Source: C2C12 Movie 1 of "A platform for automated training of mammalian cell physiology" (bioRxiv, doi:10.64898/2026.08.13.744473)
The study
The authors build an automated device that sends timed drug pulses to mammalian cells in microfluidic chambers, images them repeatedly with a moving fluorescence microscope, and measures single-cell behaviour over time.

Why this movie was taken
It is one of three replicate chambers in a pre-scheduled stimulation experiment (which replicate is not stated). C2C12 mouse myoblasts stably express the cytoplasmic calcium sensor GCaMP6f (shown in grey, brighter when calcium rises; blue excitation, 10X objective). Normal medium flows first (10 or 15 min; the text gives both), then three trains of five 2-min pulses of 5% DMSO, one pulse every 10 min, with 30 min of normal medium between trains. Images were stated to be taken every 21 s, but the frame count does not clearly match this, and many frames may be duplicates, so time per frame is uncertain. Single panel, downsampled to 10% of original size (about 5.6 µm per pixel, calculated); no clock, scale bar or pulse marker.

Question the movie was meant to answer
Does the cells' calcium signal change over the course of repeated DMSO exposure, and if so when, in which cells, and does it differ between pulses or trains?

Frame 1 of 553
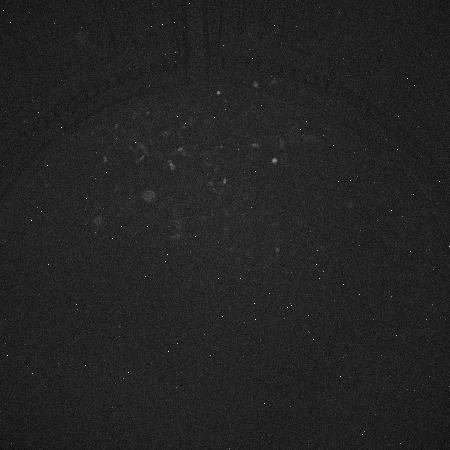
The myoblasts are at rest, holding cytoplasmic calcium low, as expected in normal medium before any scheduled DMSO. C2C12 cells are muscle precursors. In such cells, SERCA pumps load calcium into the endoplasmic reticulum and plasma-membrane pumps expel it, keeping the cytosol near 100 nM. IP3 receptors can release the store, and store-operated channels refill it. GCaMP6f binds calcium through calmodulin and brightens as calcium rises above rest, so unstimulated cells should be dim.

The experiment asks whether repeated 5% DMSO pulses disturb this balance. In other cells, DMSO at such doses can release stored calcium; it is also strongly hyperosmotic and crosses membranes quickly, so cells may shrink and then recover. Repetition could produce reproducible, weakening or growing responses, depending on store refilling, pump capacity and damage.

Here, only a few dozen faint cells rise above background, clustered in the upper part of the chamber inside its curved wall. A few compact, rounded ones are brighter, which could mean higher calcium, more sensor, or thicker, poorly attached or dying cells; one frame cannot separate these. Other cells may be present but too dim to see. The pinpoint specks, also present outside the chamber, are probably camera noise rather than active cells.

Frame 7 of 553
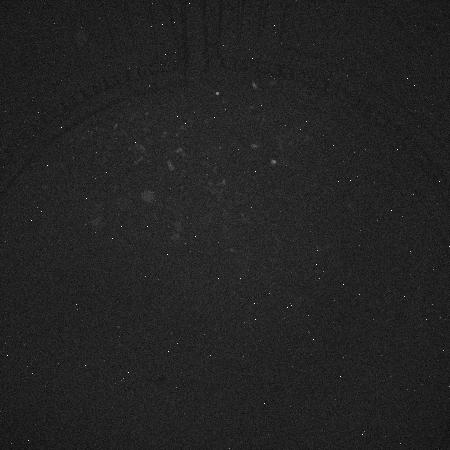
The myoblasts are not entirely silent: a few fire brief calcium transients independently, before any DMSO is due on the stated schedule. One small cell in the upper cluster brightens clearly at frame 2, a compact cell to its right at frame 4, and the elongated cell just below the first at frame 5. Each is close to baseline within a frame or so, roughly half a minute each if the 10-min pulse interval is used as the clock. Such staggered flashes argue against a shared stimulus. They could be IP3-receptor release cleared by SERCA and plasma-membrane pumps, but brief entry is as likely: in isolated mouse muscle stem cells, spontaneous transients almost vanish without external calcium and depend partly on the stretch channel Piezo1 (PMC9711862).

Beneath the flashes, several cells start above their resting level and settle by about frame 6, including the compact bright cell at the right, which falls by about a quarter. The chamber wall stays almost as sharp and the large diffuse body changes far less, so focus alone explains this poorly. The cells may be clearing calcium raised by handling or the start of flow, though slight defocus or bleaching could contribute. Any DMSO response must stand out from this sparse activity, ideally by synchrony.

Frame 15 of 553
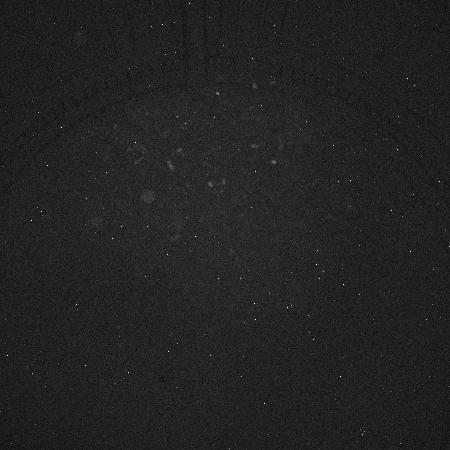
The myoblasts remain asynchronous, and the spontaneous activity has shifted to a pair of small cells near the middle of the cluster that had not fired before. The upper-left member brightens weakly at frame 13, its lower-right neighbour flashes at 14 and is back to baseline at 15, and the upper-left one then lights up strongly at 15. The two sites take turns and keep their positions, which favours two resident cells firing over one loose bright cell drifting past. Either store release or brief calcium entry, cleared by the pumps, would look like this.

Their closeness in time and space could mean a local signal, such as ATP leaking from one cell onto the next, but one pair may be coincidence, and no wave spreads to the surrounding cells.

The other cells hold steady, including the compact bright cell at the right and the elongated cell that flashed earlier. On the stated schedule this is still baseline medium, and nothing synchronous suggests DMSO has arrived.

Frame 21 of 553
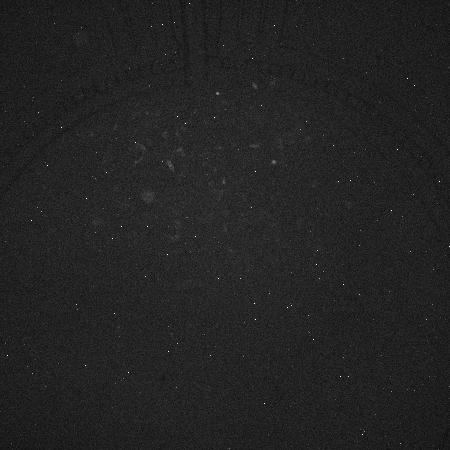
The small myoblast pair near the middle of the cluster goes through a short bout of activity and then falls quiet. The upper-left cell, bright at the start, drops close to baseline over the next two frames. The lower-right cell flashes at 16, is back near baseline at 17, and flashes again at 18 about as strongly as it did at 14. Three equal flashes on alternate frames mean this one cell is firing repeatedly, about once a minute if the 10-min pulse interval is used as the clock. It may be oscillating as IP3 receptors release calcium, inactivate and recover while SERCA refills the store, or as calcium entry recurs. Sampling this coarse cannot give a true period, because faster firing would also appear on alternate frames.

The alternation keeps signalling between the pair possible, but the adjacent cell up and to the right stays steady and no wave spreads. By frame 21 the elongated and compact right-hand cells are at the same level as at 15, so resting calcium has not drifted. No synchronous rise marks a DMSO response yet.

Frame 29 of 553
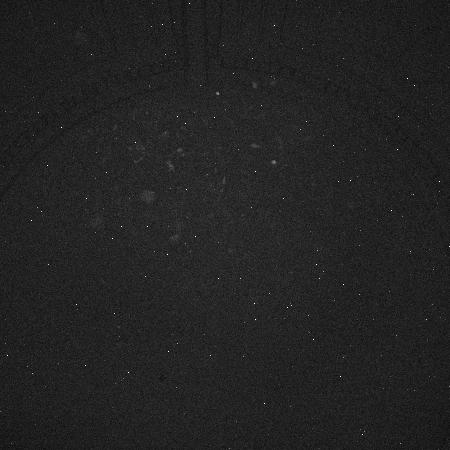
The small myoblasts in the middle of the cluster become active again, so their earlier quiet was a pause. Both members of the pair brighten modestly at frame 25 and are at baseline at 26. The lower one then flashes at 27, and at 28 the upper-left one lights up together with the adjacent cell up and to the right, previously steady. All are low again by 29. The recurrence supports repeated store release and refilling or repeated entry. The sequence from one cell to its neighbours within a frame or two makes local coupling, perhaps through ATP or gap junctions, more plausible, but sampling is too coarse to prove who triggers whom.

Other cells fire alone: one at the left edge of the cluster at 23, a small cell beside the curved one at 25, and the elongated cell at 27. Most others hold steady.

Frame 29 is about 10 min at 21 s per frame, or about 15 min if frames are nearer 33 s apart as the 10-min pulse interval suggests, so the baseline may be ending. The activity begins earlier and stays local, so it is probably spontaneous rather than a DMSO response.

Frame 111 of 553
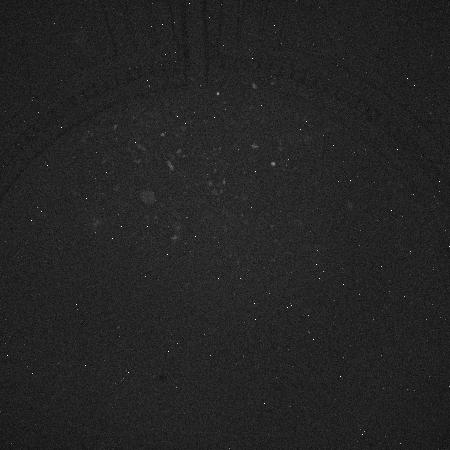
The myoblasts now respond together, five times. Shared calcium rises begin at frames 32, 50, 68, 86 and 104, exactly 18 frames apart, and each is over within about four frames. The count and regularity match the first train of five DMSO pulses. With pulses 10 min apart, frames here are about 33 s apart rather than 21 s; the first rise then falls near 17 min, close to a 15-min baseline plus delivery delay, and each lasts about 100 s, near the 2-min pulse.

The elongated cell, the one just above it, the cell beside the middle pair and several left-hand cells take part repeatedly, with varying strength: the cell above the elongated one leads at 86, and the compact right-hand cell nearly triples at 50. Often a sharp flash is followed by a weaker shoulder, and a few cells, such as the diffuse one at the lower left, rise only slowly. The large diffuse body does not brighten, so illumination is not the cause. DMSO probably releases stored calcium or admits it, and pumps clear the load each time.

Recruitment grows from 9 to 18 of 24 measured cells, perhaps as cells become more responsive or more DMSO reaches them. Between pulses a few cells fire alone, notably the elongated one at 45 and 81.

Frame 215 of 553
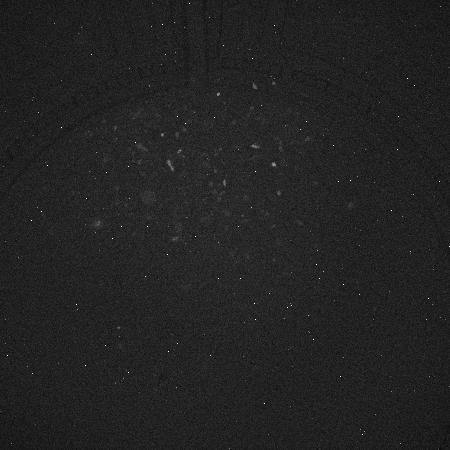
The myoblasts rest and then respond again, more broadly. From 108 to 182 no shared rise occurs; only single cells fire, including the middle pair, the small cell below the curved one and the compact right-hand cell. The compact cell is therefore excitable on its own. This silence fits the 30 min of normal medium.

Shared rises return at 184 and 212, recruiting 19 and 22 of the 24 measured cells. At 21 s per frame their 28-frame spacing is 9.8 min, so these are probably the first two pulses of the second train. The 80-frame gap from the last rise fits the scheduled 40 min between pulses only if frames come closer together partway through it.

The cells near the upper wall and left edge lead at 183, and the elongated cell, the one above it and the one beside the middle pair follow at 184. At 212 the wall and left cells again come first, with the compact right-hand cell and the one beside the middle pair peaking at 213. Such an order suggests DMSO entering from the upper side of the chamber. After the flashes, lower calcium signals persist for about three frames: 215 is this later phase, in which the diffuse lower-left cell also brightens. The large diffuse body stays unchanged, so illumination is not responsible.

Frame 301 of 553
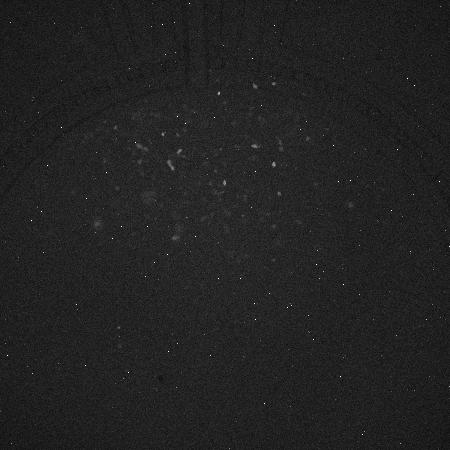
The myoblasts complete a second set of five shared calcium rises: after 184 and 212 come 240, 269 and 297, about 28 frames or 10 min apart. The count and spacing fit the second DMSO train, and the earlier quiet interval fits the rest, so a DMSO-linked stimulus now looks likely, although medium switching is not excluded. Of 24 measured cells, 20 to 22 take part each time, so the response does not fade.

Each rise has two parts. First come sharp flashes lasting a frame or two, starting in cells near the upper wall and reaching those further into the chamber about 20 to 40 s later, as expected if the stimulus sweeps in. Then a lower plateau persists to 244, 273 and 301, about 100 s after onset, near the pulse length. In the plateau many cells are moderately brighter. In most measured cells their total as well as peak signal rises, so sharper focus alone is not enough; calcium, a volume change or a direct effect on the sensor remain possible. In astrocytes DMSO also evokes fast and slower calcium responses, largely from the endoplasmic reticulum (PMC10706453).

A small round cell above the elongated one stays out of the shared flashes but fires brightly for one frame at 274, as the plateau ends. Rehydration on DMSO washout may have stretched it.

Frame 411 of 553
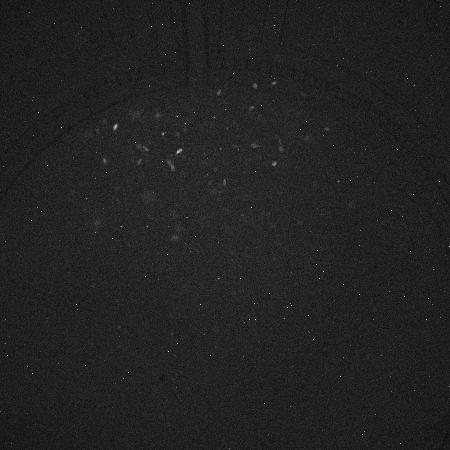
The myoblasts rest for a second long interval and then respond to what is probably the first pulse of the third train. At 302, just as the previous plateau ends, the small round cell above the elongated one again flares for about two frames, repeating its flash at 274. That timing points to the return to normal medium, perhaps through swelling, rather than to DMSO arrival.

From about 304 to 408 no shared rise occurs, so the rhythm does stop during rest. Individual cells still fire, chiefly the small cell just below the curved one, including at 383 and 387, the upper-left middle-pair cell, including at 390, and a small cell above that pair. Their activity without a shared rise shows excitability that does not need a pulse. The elongated cell, which earlier fired alone between pulses, now stays quiet.

At 411 the cell near the left wall and the one just above the elongated cell flare strongly and some neighbours weakly, while the cell beside the middle pair is still dim. This looks like the leading edge of a pulse reaching the upper side first. It comes 114 frames after 297, or 40 min at 21 s per frame, exactly the interval expected across 30 min of rest. The familiar cells remain in place, so stores, pumps and sensor still work.

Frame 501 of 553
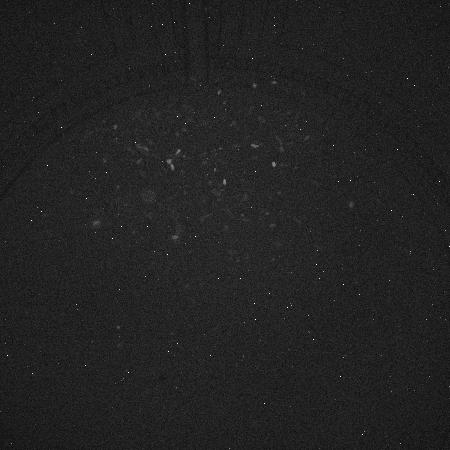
The myoblasts respond strongly to repeated pulses, and one cell is lost. The rise begun at 411 spreads at 412 to the elongated cell and the one beside the middle pair, and shared rises follow at 440, 468 and 497, about 10 min apart. Each recruits 19 to 22 of 24 measured cells, as many as in the previous train, so there is no sign of habituation. At 497 the cell near the wall has already begun at 496, and the compact right-hand cell, the elongated cell and many others join. The lower plateau persists to 501 and then falls, so the pumps still clear calcium within about a minute of the pulse ending.

The exception is the small round cell above the elongated one. At 416, as the first of these plateaus ends, it flares to about five times its usual brightness, its third flare at the end of a pulse. It is dim and irregular at 417, gone by 418, and never returns. The cell has probably lysed or detached: a large calcium load at washout, then abrupt loss of a soluble sensor, fits membrane rupture during osmotic swelling, although flow could have carried it away. Bright material appears lower in the chamber at 417 only, which may be its debris. No other tracked cell disappears, so such damage is rare.

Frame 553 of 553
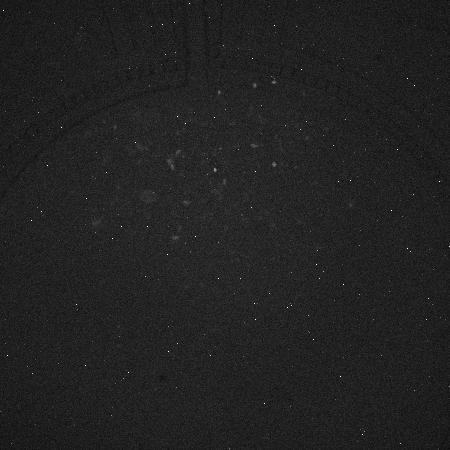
The myoblasts give a fifth shared calcium rise at 525, completing the third set of five, and then return to scattered firing. Again 22 of 24 measured cells take part: the cell near the left wall and the one just above the elongated cell flare at 525, the compact right-hand cell peaks at 526, and a lower plateau lasts to about 529. By 532 most cells are low, so pumps still clear calcium after fifteen pulses.

The quiet that follows contains only single-cell events: the upper-left middle-pair cell flashes at 539 and again at 543, a cell in the upper part of the cluster at 548 and 549, and at 553 the small cell just above the middle pair lights up. These resemble the spontaneous activity of the earlier rests, from release or entry. The lower member of the pair, so active at the start, does not clearly fire.

No shared rise appears by 553, and none is due, because the five scheduled pulses of the third train are finished. The absence of a sixth rise supports the pulses, rather than a free-running cell rhythm, as the driver. Without a switch to plain medium on the same schedule, DMSO chemistry, osmolarity and the act of switching cannot be separated.

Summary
C2C12 myoblasts keep cytoplasmic calcium low with SERCA and plasma-membrane pumps; store release or entry produces brief GCaMP6f flashes. At first (frames 1–29) a few cells flash independently. Then shared rises come in three sets of five: frames 32, 50, 68, 86, 104; then 184, 212, 240, 269, 297; then 411, 440, 468, 497, 525. Only scattered single-cell firing fills the gaps. The 28-frame spacing of the last two sets is 10 min at 21 s per frame, and the 114-frame gap between them is 40 min. In the first set the same 10 min spans 18 frames, so frames there were probably about 33 s apart. Each rise lasts about 100 s, near the 2-min pulse. Both replicate chambers show the same fifteen rises within a frame or so.

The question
Yes, calcium changes with each pulse. Most measured cells respond, led by those near the upper wall; a few, such as the middle pair, fire mainly on their own. Recruitment grows through the first train (9 to 18 of 24 cells) and stays at 19–22 in the second and third, with no sign of habituation. All three chambers show a weak first pulse and larger later trains; slower early sampling explains only part of this. No pulse marker or medium-only switching control is available, so DMSO chemistry, its osmotic load and switching cannot be separated. At 5% DMSO, membrane pores are not the expected route: in fibroblasts, at low concentrations (below about 10%), there is almost no calcium entry (PMC3404987).

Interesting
1. The response has two phases and a direction. Sharp flashes begin near the upper wall and reach cells further in about 20–40 s later (lag against depth, rank correlation 0.80; 0.77 and 0.81 in the replicates). A lower plateau then lasts until the pulse ends. This may be DMSO sweeping in, causing rapid release, then a smaller sustained calcium rise, shrinkage or a direct sensor effect. Astrocytes also show fast and slow DMSO responses (PMC10706453). Confidence is high for direction, moderate for mechanism. A flow dye, a calcium-insensitive volume marker and thapsigargin would test it.

2. One small round cell flares at 274, 302 and 416, each time as the plateau ends, and its fluorescence vanishes by 418. Washout probably swells the cell; in astrocytes hypotonic swelling raises calcium through stores and channels (PMC13518189). Final rupture or detachment would explain the loss. Confidence is high for the timing, moderate for lysis, as only one cell did this. Propidium iodide and slower DMSO removal would test it.

3. Spontaneous firing changes hands. The lower middle cell fires often before 182 and rarely later, and the elongated cell stops firing between pulses, while small cells below the curved one and above the pair become active. Repeated DMSO may reset excitability, or activity may simply drift. Confidence is low; an unpulsed chamber would distinguish these.

